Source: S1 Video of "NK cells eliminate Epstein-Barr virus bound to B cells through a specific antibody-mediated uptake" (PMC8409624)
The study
The authors mix human natural killer (NK) cells with B cells carrying Epstein-Barr virus (EBV) particles on their surface, add human serum with or without antibodies against EBV, and examine how the NK cells respond and what becomes of the virus particles and the B cells.

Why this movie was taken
It follows live cells over time, to complement flow cytometry and fixed-cell confocal images. Primary human B cells were coated with EBV particles from the B95.8 line for 1 h at 4°C, washed, and mixed 1:1 with NK cells in 3% serum from an EBV-seropositive donor (EBV S+); a companion movie uses seronegative serum. Green: NK cells (CFSE dye). Red: virus particles (PKH26 membrane dye). Grey: bright field; the B cells have no dye of their own. Single panel, confocal with 63x objective, 37°C, one image every 18 s; the printed clock runs from 00:00 to about 41:28 min:sec. A red arrow is drawn on the first frame; the paper does not explain it. No scale bar visible.

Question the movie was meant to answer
When anti-EBV antibodies are present, how do NK cells and virus-coated B cells behave towards each other, and what happens to the virus particles and the cells over time?

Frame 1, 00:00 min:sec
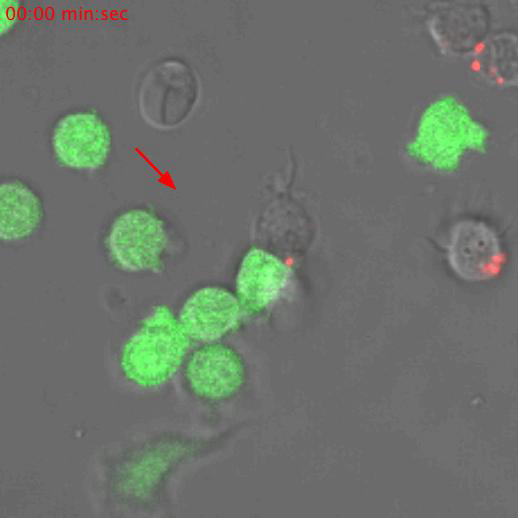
Natural killer (NK) cells are meeting B cells that carry Epstein-Barr virus on their surface, in serum containing antibodies to the virus. From other work, EBV attaches to B cells when its gp350 binds CD21, and the 4°C coating step should have held most particles at the membrane. IgG on those particles can engage CD16 on NK cells, which can trigger adhesion, granule release and killing of the B cell (ADCC), or possibly transfer of antibody-bound virus into the NK cell. The movie can help separate these outcomes: a killed B cell should bleb, swell or lose its integrity, whereas a transfer would move the PKH26 signal onto or into a CFSE-labelled cell.

One contact already exists. An NK cell in a small cluster presses a broadened face against an undyed, probably B, cell, with a PKH26 spot at the edge of their interface. That suits an antibody-bridged contact, but one frame cannot exclude chance touching. Other virus-bearing B cells have no NK partner; one holds its virus in a patch at one side, perhaps gathered by antibody crosslinking. Most NK cells are round, while a few are ruffled or elongated, suggesting motility. The contacted B cell still looks intact, and no NK cell clearly contains virus.

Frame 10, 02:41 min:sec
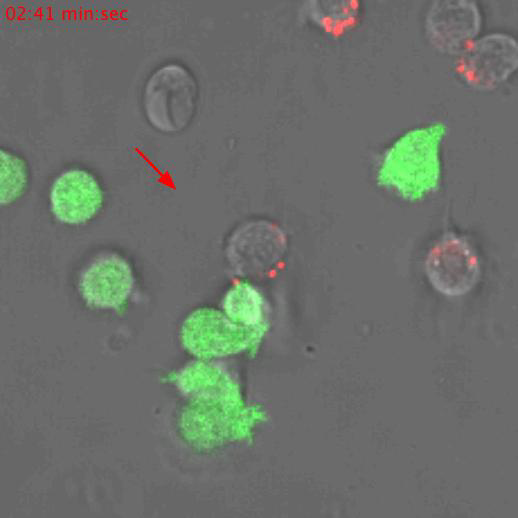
The NK–B-cell contact lasts through nearly three minutes of movement, which makes chance touching less likely, though it doesn't prove that antibody holds it. The NK cell rounds up and its broad face narrows, while a PKH26 spot stays at the junction from about 01:11. Virus bound by both cells, through CD21 on one side and IgG–CD16 on the other, could sit there, but the spot has not clearly entered the NK cell. Neighbouring NK cells ruffle, and one stretches around the contacting cell, probably through actin-driven crawling.

The target B cell extends and retracts thin processes without sustained blebbing or swelling, so there is no visible killing yet. More virus appears along its free side, probably as it turns or moves through the optical section. On the B cell without a partner, the virus patch shifts around the cell and separates into spots, so my suggestion of an antibody-gathered patch is weaker; rotation may explain much of this. The motile NK cell near it has not made contact.

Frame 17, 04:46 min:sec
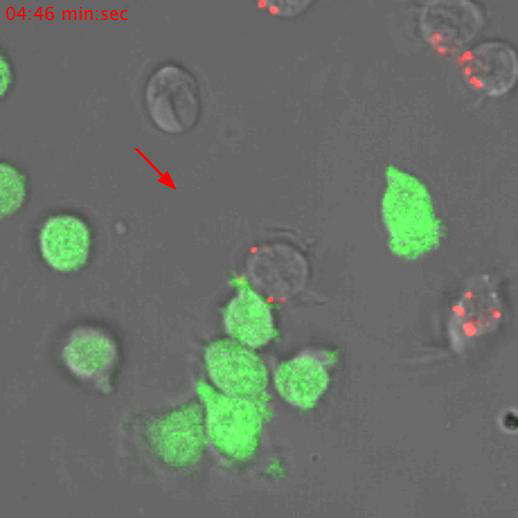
The NK cell is renewing its hold on the B cell by reaching toward virus on its surface. The contact thins around 03:16 to 03:34, when the NK cell lies partly out of the focal plane. By 04:10 the cell has pushed a thin process up the B cell's flank, probably driven by actin. A PKH26 spot meets this process, overlapping its CFSE signal at 04:10 and 04:46 but sitting at its tip at 04:28. This fits FcγR (CD16) binding to IgG-coated virus, but a spot lying above or below the process would also overlap, so uptake is unproven.

Virus on the B cell converges on this flank from both directions: spots on the pole away from the NK cell and spots along the underside both shift toward it between 02:41 and 04:28. Rolling in the plane would carry them the same way round, so membrane movement toward the contact, or the cell tumbling through the plane, fits better. The earlier junction spot leaves the plane at 02:59, so the present one may be a different particle cluster. The B cell keeps a smooth outline and moving fine processes, with no sign of killing.

Another NK cell settles beside the cluster. The partnerless B cell elongates and trails a tail, more like crawling than injury.

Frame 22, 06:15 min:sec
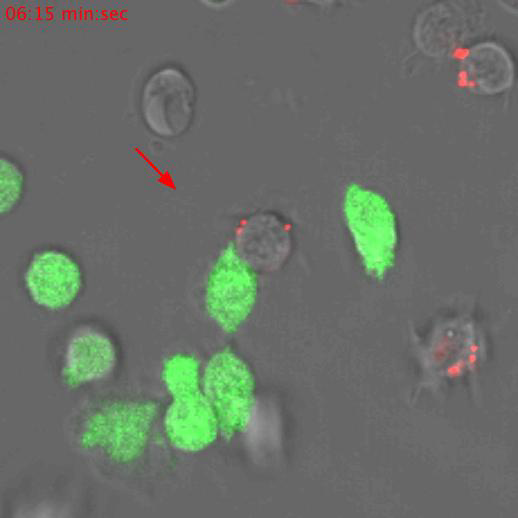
The NK cell may now be taking virus from its target. At 05:04 a PKH26 spot sits within the NK cell's ruffled process, and by 05:22 it is still there but clearly away from the B-cell edge. This supports transfer onto the NK cell better than simple overlap did, probably by CD16 pulling IgG-coated virus off CD21. The spot is gone by 05:40, so I cannot tell uptake from loss of focus or detachment.

The NK cell keeps hold while leaving its NK neighbours: a gap opens behind it, and it becomes a spindle with its leading tip along the B-cell flank. The pair moves together, implying firm adhesion, with the NK cell probably pushing or following. The B cell rounds and shows fewer fine processes, but remains intact and still carries virus.

A second, elongated NK cell crawls toward this pair. The partnerless B cell puts out many spikes, still without clear injury. Elsewhere, virus gathers between two touching B cells, perhaps bridging them.

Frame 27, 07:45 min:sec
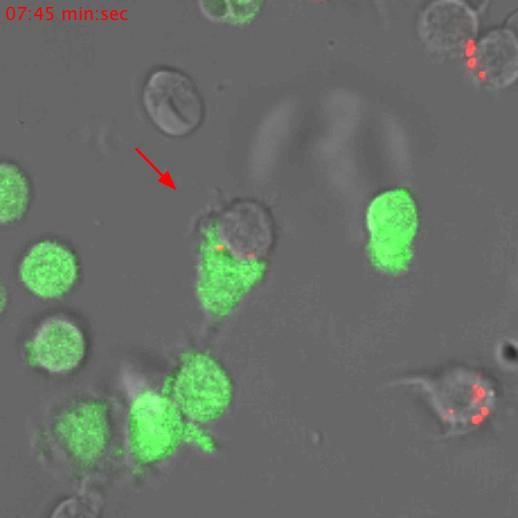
The NK cell is turning its narrow grip into a broad, synapse-like cup around the B cell. Its leading tip ruffles along the flank by 06:51, a second process appears under the other side, and by 07:27 the space between them has filled, probably through actin-driven spreading. Its rear tapers into a thin trailing process, then shortens as the front widens.

Virus now meets this contact: a PKH26 spot overlaps the second process at 07:09, and another sits in the opposite lobe at 07:27 and 07:45. With none left on the B cell's free side in this plane, CD16 may be capturing IgG-coated particles, though B-cell rotation could also bring them there. All distinct spots vanish at 06:33 and two reappear, so disappearance alone cannot show uptake.

The B cell stays intact. The second NK cell does not close in as I suggested; it briefly extends a process toward the pair, then retracts it. The partnerless B cell replaces most spikes with one long process.

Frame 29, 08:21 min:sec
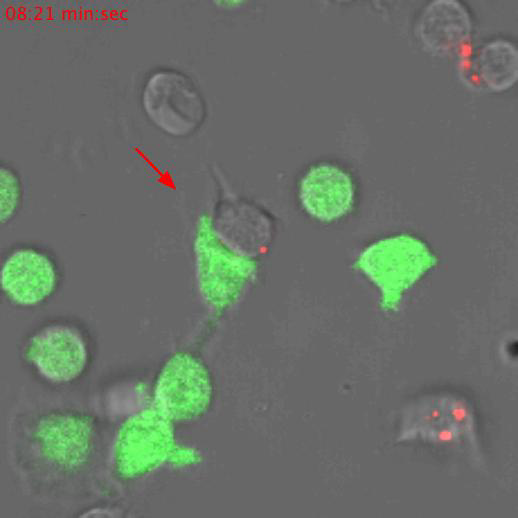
The NK cell keeps its cup-like hold on the B cell, but this interval weakens the idea that it is capturing virus there. The PKH26 spot overlapping its upper lobe at 07:45 is gone by 08:03, and only faint spots remain along the interface and its edge. By 08:21 a clear spot sits on the B cell just beyond the lower edge of the cup. If this is virus that had been in the contact, it is still on the B cell; turning of the pair or a different particle could also explain it. The NK cell's rear draws out into a thin process with faint CFSE, probably a uropod still tethered toward its NK neighbours.

The B cell extends a process from the pole away from the contact and becomes slightly angular, without blebbing or swelling, so it looks active rather than dying.

A round NK cell comes into focus beside the pair, probably by sinking rather than by being recruited. The second NK cell spreads into a fan with a narrow tail, while the partnerless B cell flattens and still carries virus.

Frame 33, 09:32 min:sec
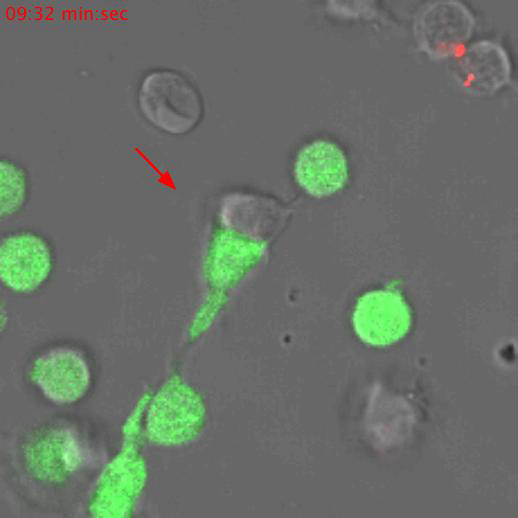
The NK cell is now strongly polarised. Its front flattens into a broad face against the B cell, while its thin rear process fills with CFSE-labelled cytoplasm and becomes a thick uropod. The NK neighbour behind it is drawn to a point toward that uropod, so a membrane tether probably still links them under tension.

The PKH26 spot, just outside the cup at 08:21, reaches the interface by 08:57 and overlaps the NK edge at 09:14, reviving the capture idea I had weakened. CD16 could be gathering IgG-coated virus as the NK cell spreads, but B-cell turning would also carry it there. Its absence at 09:32 does not show uptake: the partnerless B cell, blurred by then, also loses its distinct spots without an NK cell.

The target B cell becomes cap-shaped, probably pressed by the NK front, and extends a fine process that reaches or nearly reaches the round NK cell. It shows no clear blebbing or swelling. The fan-shaped second NK cell rounds up by 08:39, apparently pausing its crawl.

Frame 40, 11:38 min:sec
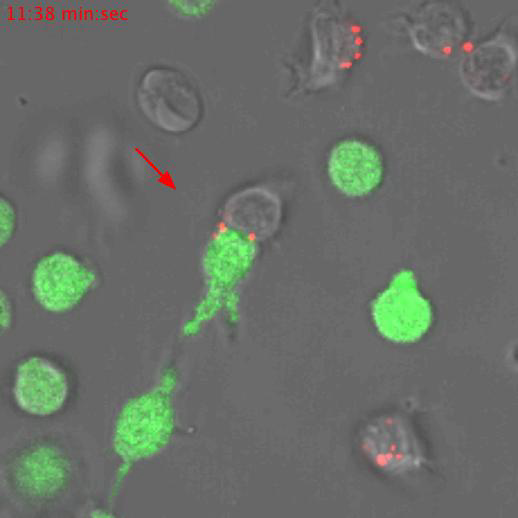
The NK cell now holds virus at its contact with the B cell more steadily. Its front first flares sideways by 10:08, then narrows, and from 11:02 to 11:38 PKH26 spots sit at both edges of the interface. This persistence fits IgG-coated particles bridging CD16 and CD21 better than a passing overlap, but the spots lie at the border of the CFSE-filled cytoplasm, so they show no uptake.

The B cell rounds up as the NK front narrows, suggesting its cap shape was reversible deformation. Its outline stays smooth, so no killing is visible after more than eleven minutes. The round NK cell moves away without forming a stable contact.

Behind the pair, the uropod shortens by 10:44, then lengthens and forks. The NK neighbour becomes spindle-shaped and extends along a now visible thin strand, strengthening the tether idea.

The partnerless B cell shows virus again from 09:50, confirming that its earlier loss was focus. A newly arrived, crawling B cell carries virus along the side opposite its ruffles, perhaps swept there by membrane flow.

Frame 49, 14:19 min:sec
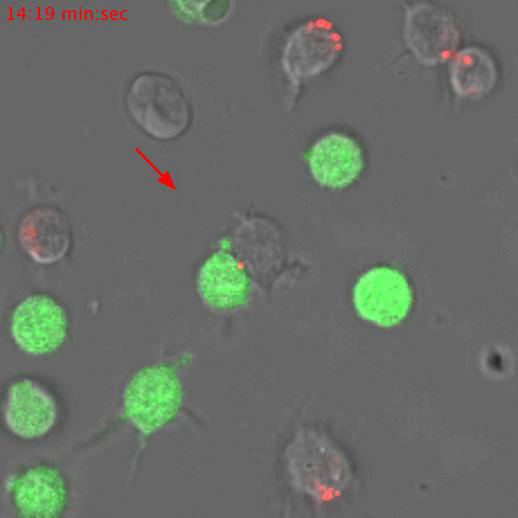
The NK cell now appears to draw virus off its target, the best evidence for transfer so far. At 11:56 and 12:31 a PKH26 spot overlaps the NK tip while another stays just above it on the B cell. By 13:07, and still at 13:25, a faint spot lies on the NK flank, away from the interface. CD16 pulling on IgG-coated virus could do this, but surface attachment and uptake look alike here. Another spot holds at the junction from 13:25.

The NK cell meanwhile retracts its uropod and rounds up, and its strand to the NK neighbour is no longer evident after 12:31, so the tether has probably released. By 14:19 it pushes a small knob up the B-cell flank.

The B cell changes too: its sharp rim fades and its free side becomes ragged with processes. Neighbours stay sharp, so this may be spreading or early injury; there is no definite blebbing or lysis.

The bright NK cell extends and withdraws ruffles without making contact. A newly settled B cell also carries virus.

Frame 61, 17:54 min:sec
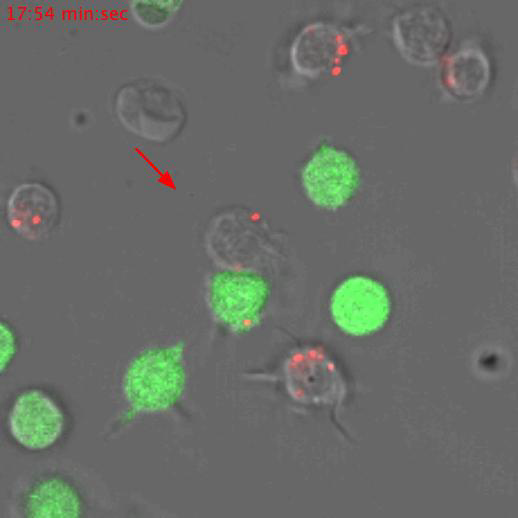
The NK cell now carries virus on the side facing away from its target, the strongest sign of transfer yet. A PKH26 spot appears at its far edge at 17:18 and lies within the CFSE-labelled outline by 17:54. CD16 may have captured IgG-coated virus, with rearward membrane flow carrying it toward the intermittently extended uropod. However, its path from the interface is not visible; pickup of free virus or virus from another cell is possible, and an overlying surface particle would also look internal.

The junction spot fades after 14:54, returns by 17:18 and dims again, while the contact persists. Another spot appears on the B cell's free pole, so it still bears virus. The B cell's outline was smoother by 14:54 and its processes later return, which weakens my suggestion of early injury; it shows no blebbing or lysis.

A virus-bearing B cell crawls close to the pair without touching it. Its virus shifts from the far side to the side facing the pair, so simple rearward sweeping cannot explain its distribution.

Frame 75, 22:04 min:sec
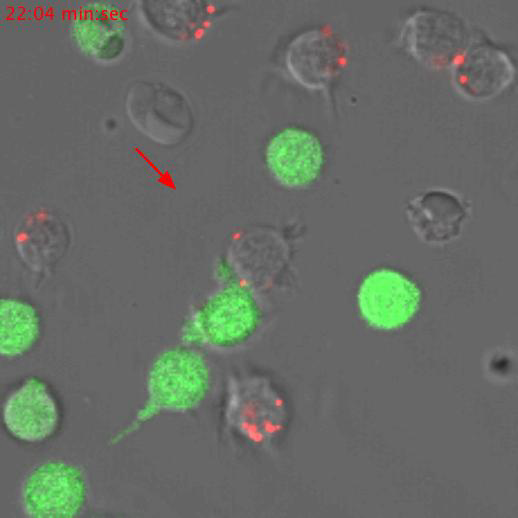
The NK cell loosens its grip, then re-engages the same B cell, apparently keeping some virus in between. Virus sits at the NK tip at 19:23 as the NK cell throws out two rear processes. By 19:59 a gap separates the cells in this plane, yet a PKH26 spot lies at the NK rear, well away from the B cell. This strengthens the case for transfer, since B-cell overlap cannot explain it, though uptake remains unproven and the spot is lost by 20:35.

The gap persists at 20:35; a thin link outside the plane may remain. The NK cell reaches back by 21:28, and by 22:04 a process climbs the B-cell flank, with virus again at the junction. CD16 binding to remaining IgG-coated virus could restore the contact.

The B cell stays intact, with active processes and virus still on its surface, so detachment did not follow visible killing. The NK neighbour, trailing a long uropod, meets the NK rear. In the B-cell doublet, virus repeatedly gathers at the junction, supporting bridging without an NK cell.

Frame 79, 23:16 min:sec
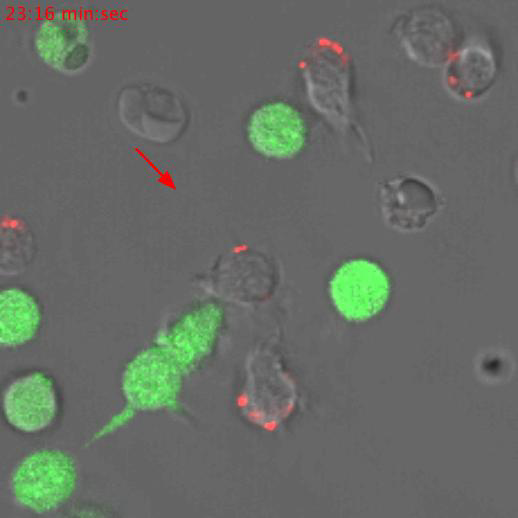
The NK cell lets go of its target again, so the re-engagement lasted only about a minute. By 22:22 it has withdrawn the process on the B-cell flank, though it still lies against the B cell, with faint virus between them until 22:40. By 22:58 it has rounded into a smaller profile with a gap in this plane, crossed only by fine B-cell processes. It then stretches back toward the B cell by 23:16, without clearly restoring a broad contact. Its rear now presses against the NK neighbour, which may help hold it back.

At 22:22 a PKH26 spot overlaps the NK rear, repeating the pattern seen at 19:59 and again favouring transfer, though surface-bound and internal virus still look alike. The target keeps virus on its free surface, so any removal is incomplete. It stays smooth and intact, and its processes shift from the free side to the NK-facing side, suggesting turning or active probing rather than injury.

The virus-bearing B cell nearby elongates toward the target. Another B cell draws out a tail with virus at the opposite pole, further evidence against simple sweeping into the tail.

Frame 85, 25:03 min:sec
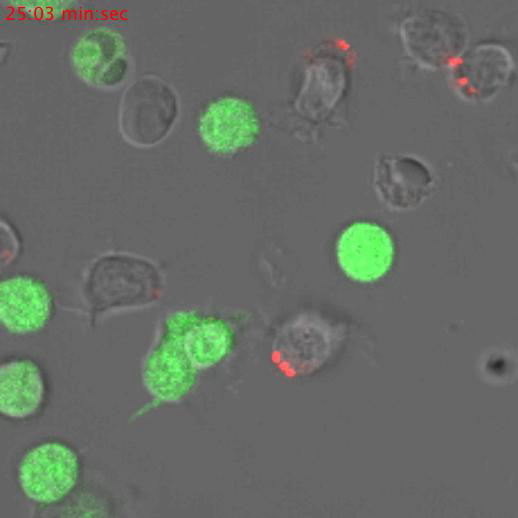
The target B cell has crawled away alive from the NK cell. By 23:34 it stretches and grows pointed processes, and by 25:03 it has moved steadily past the NK tip, about two cell diameters in under two minutes, while neighbours hardly move. Such polarised crawling, probably actomyosin-driven, argues against lethal injury so far, though delayed death remains possible. Its surface virus is clear until 23:52, then only faint by 25:03. Rotation could hide it, and because this virus sat on the free side, its loss cannot be credited to NK capture.

The NK cell does not follow. At 23:34 a PKH26 spot overlaps its border with the NK neighbour, again consistent with transferred virus, but it is gone from this plane by 23:52. The two NK cells then pack and ruffle together, which blurs their identities.

The nearby virus-bearing B cell rounds and moves off rather than joining its neighbour, keeping its virus patch. The upper B cell withdraws its tail while virus stays at the opposite pole.

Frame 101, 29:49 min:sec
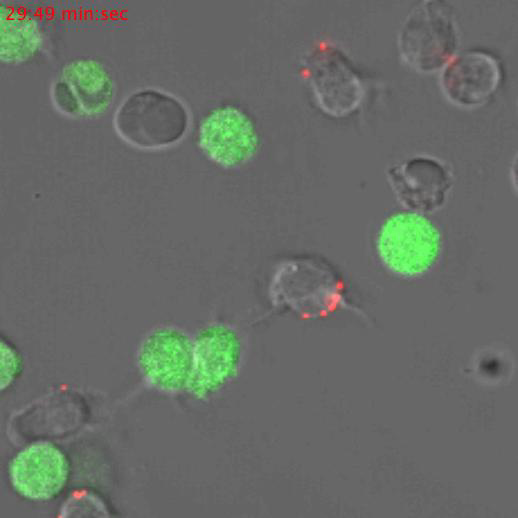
The released B cell is still alive and crawling, and it still carries virus, so NK contact neither killed it nor stripped it within this time. PKH26 spots reappear at its edge by 25:57, which means their fading at 25:03 was not full removal. It rounds the NK pair, with virus mostly on its trailing side, and by 28:56 touches another, round NK cell. That NK cell doesn't spread, and no virus shows at the contact; CD16 may simply meet too little IgG-coated virus there.

The nearby B cell gives a useful comparison: its virus dwindles by 27:26 and returns as a broad crescent by 29:49, with no lasting NK grip. Its process seems to reach the bright NK cell at 27:26, but that cell stays round.

The paired NK cells withdraw their ruffles and settle along a flat boundary, apparently becoming less active. The neighbour's uropod thins to a strand with little visible CFSE but is not lost: the released B cell's process meets or nearly meets it at 27:08, and a strand reaches toward the B cell again by 29:32 to 29:49. The two cells could therefore stay in touch without a broad contact. The pair shows no distinct virus here, so any transferred particles are hidden, dimmed or lost, and uptake remains unproven. Virus still gathers at the B-cell doublet's junction.

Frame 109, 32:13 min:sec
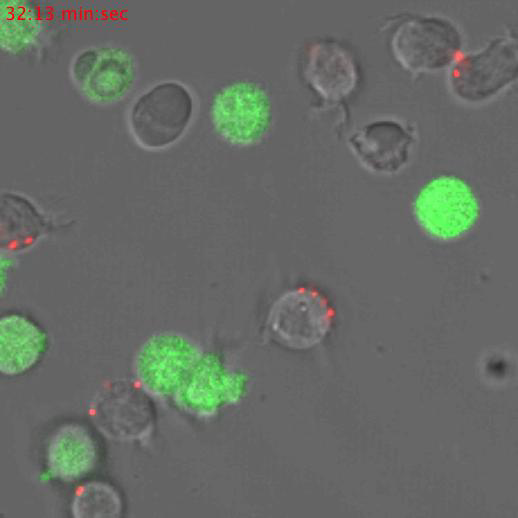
The released B cell crawls back to the NK pair, but the cell it meets is probably not its former partner. By position, and by the strand it had extended toward the B cell, this is the former partner's NK neighbour, which had not held this B cell before. The B cell rounds up against it by 31:55, and at 32:13 a PKH26 spot sits at this edge while another remains on the opposite side, toward the round NK cell it touched earlier. CD16 could be binding the remaining IgG-coated virus there, but the touch is too brief to show capture. The B cell's outline stays intact, with no sign of killing. The probable former partner, on the far side of the pair, throws out lobed ruffles away from the B cell, so my view that the pair was becoming less active no longer holds.

The B cell with the broad crescent is untouched by NK cells, yet its virus passes from one side round to the opposite side within about two minutes, probably as the cell turns while crawling. Virus can thus relocate without an NK grip.

The bright NK cell separates from an undyed cell showing no virus by 30:43, without spreading, which would fit a need for virus-bound IgG. Virus still gathers at the B-cell doublet's junction.

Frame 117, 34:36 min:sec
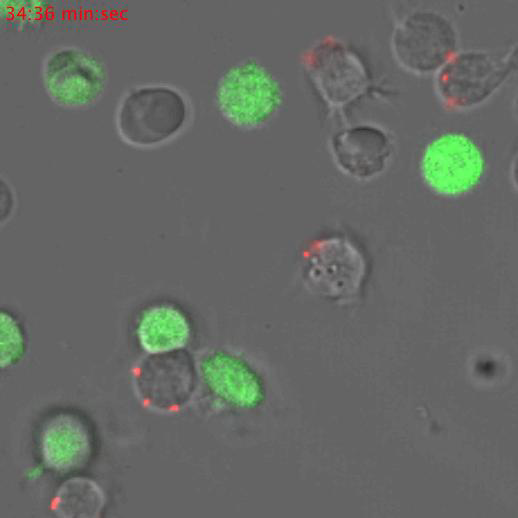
The returning B cell has wedged itself between the paired NK cells, turning a brief touch into a conjugate, this time mainly with the neighbour NK cell rather than its probable former partner. The neighbour draws out into a teardrop along the B cell at 32:49, sits against it from 33:06, and by 34:36 they share a flat, broad face. The probable former partner withdraws its ruffles and becomes spindle-shaped on the B cell's other flank. A second NK cell can thus take hold of a target that another has released. The neighbour loses most of its CFSE signal between 33:42 and 34:18 but recovers it, so it left the focal plane rather than leaked dye. Virus spots lie near this contact at 33:42 and 34:18, yet by 34:36 the clear ones are on the B cell's free side. CD16–IgG binding may hold the cells, but there is no clear capture here. The B cell stays intact.

On the NK-free B cell with the crescent, separate virus spots gather into a compact cap by 33:42, then look sparser at 34:36. This revives antibody crosslinking and actin-driven capping, though rotation still contributes. Vesicles are visible inside it, without PKH26. The upper B cell reaches a process to an undyed neighbour, keeping virus at its opposite pole.

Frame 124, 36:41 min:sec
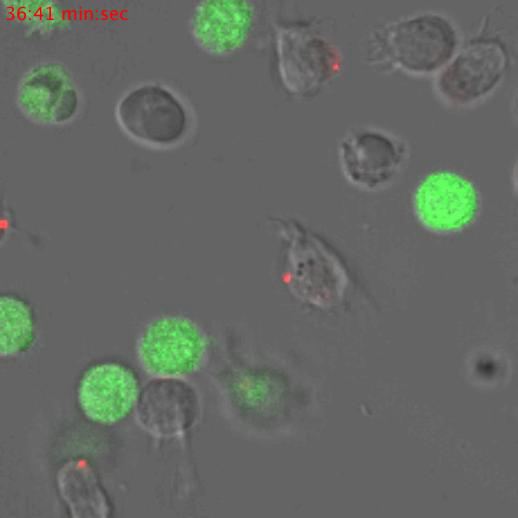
The neighbour NK cell now gathers the wedged B cell's visible virus at their contact. As it puts out a small process at the edge of the interface, a PKH26 spot that lay on the B cell's flank at 34:36 appears to move up to that process by 34:54 and into the contact by 35:12. A spot stays there until 36:23 and is almost lost by 36:41, while the other free-side spots disappear. CD16 may be holding IgG-coated virus there, although B-cell turning could carry it in, and its loss cannot show uptake. The round NK cell the B cell touched earlier settles against its flank by 35:48. The target stays intact and extends long processes from its free side by 36:41.

The spindle-shaped NK cell, probably the B cell's first partner, ends its touch on the other flank after 35:30 and blurs out of focus. A faint PKH26 spot overlaps its CFSE signal at 35:48, 36:23 and 36:41, away from the B cell. This again suggests transfer, not proven uptake; the virus could date from the first long contact or from the recent flank contact, where none was visible.

The NK-free B cell elongates while its virus jumps between opposite sides within 18 s, so rotation or focus change explains more than the capping I revived. The upper B cell withdraws from its neighbour, and the doublet's junction loses its clear virus, so any bridging there is intermittent.

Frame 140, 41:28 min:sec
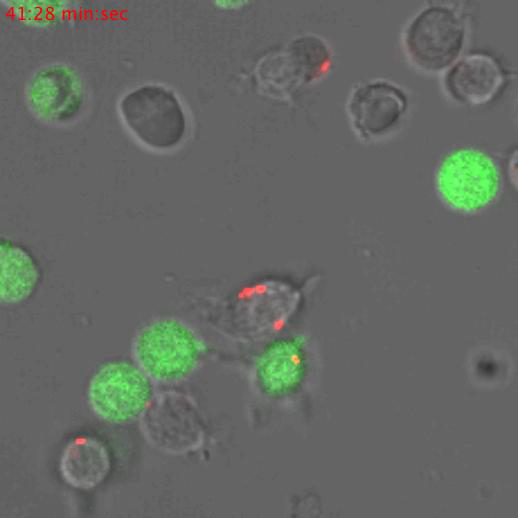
The probable first partner of the B cell now carries virus with no B cell beside it, the clearest sign of transfer in this movie. This spindle-shaped NK cell stretches out and then, from 38:46 to 39:04, contracts into focus as a ruffled, compact cell. Two PKH26 spots lie on it at 38:46, one well inside the CFSE-filled body, and one or two stay with it through every later shape change until 41:28. Spots that travel with the cell for nearly three minutes are attached to it or inside it, not B-cell particles that merely overlap. CD16 probably captured IgG-coated virus, either in the first long contact or while the cell flanked the wedged B cell; pickup of free particles is possible, and surface attachment still isn't separable from uptake.

The vesicle-bearing B cell reaches this NK cell only at the end, so it is an unlikely source. It arrives with virus facing the NK cell and more along its opposite side.

The wedged B cell retracts its long processes and separates from the upper NK cell while staying against the other. A virus spot sits at the upper contact at 37:35, then others appear on its free side and near the remaining contact. It remains intact, so 41 minutes show repeated contacts and probable virus transfer without visible killing; later death remains possible.

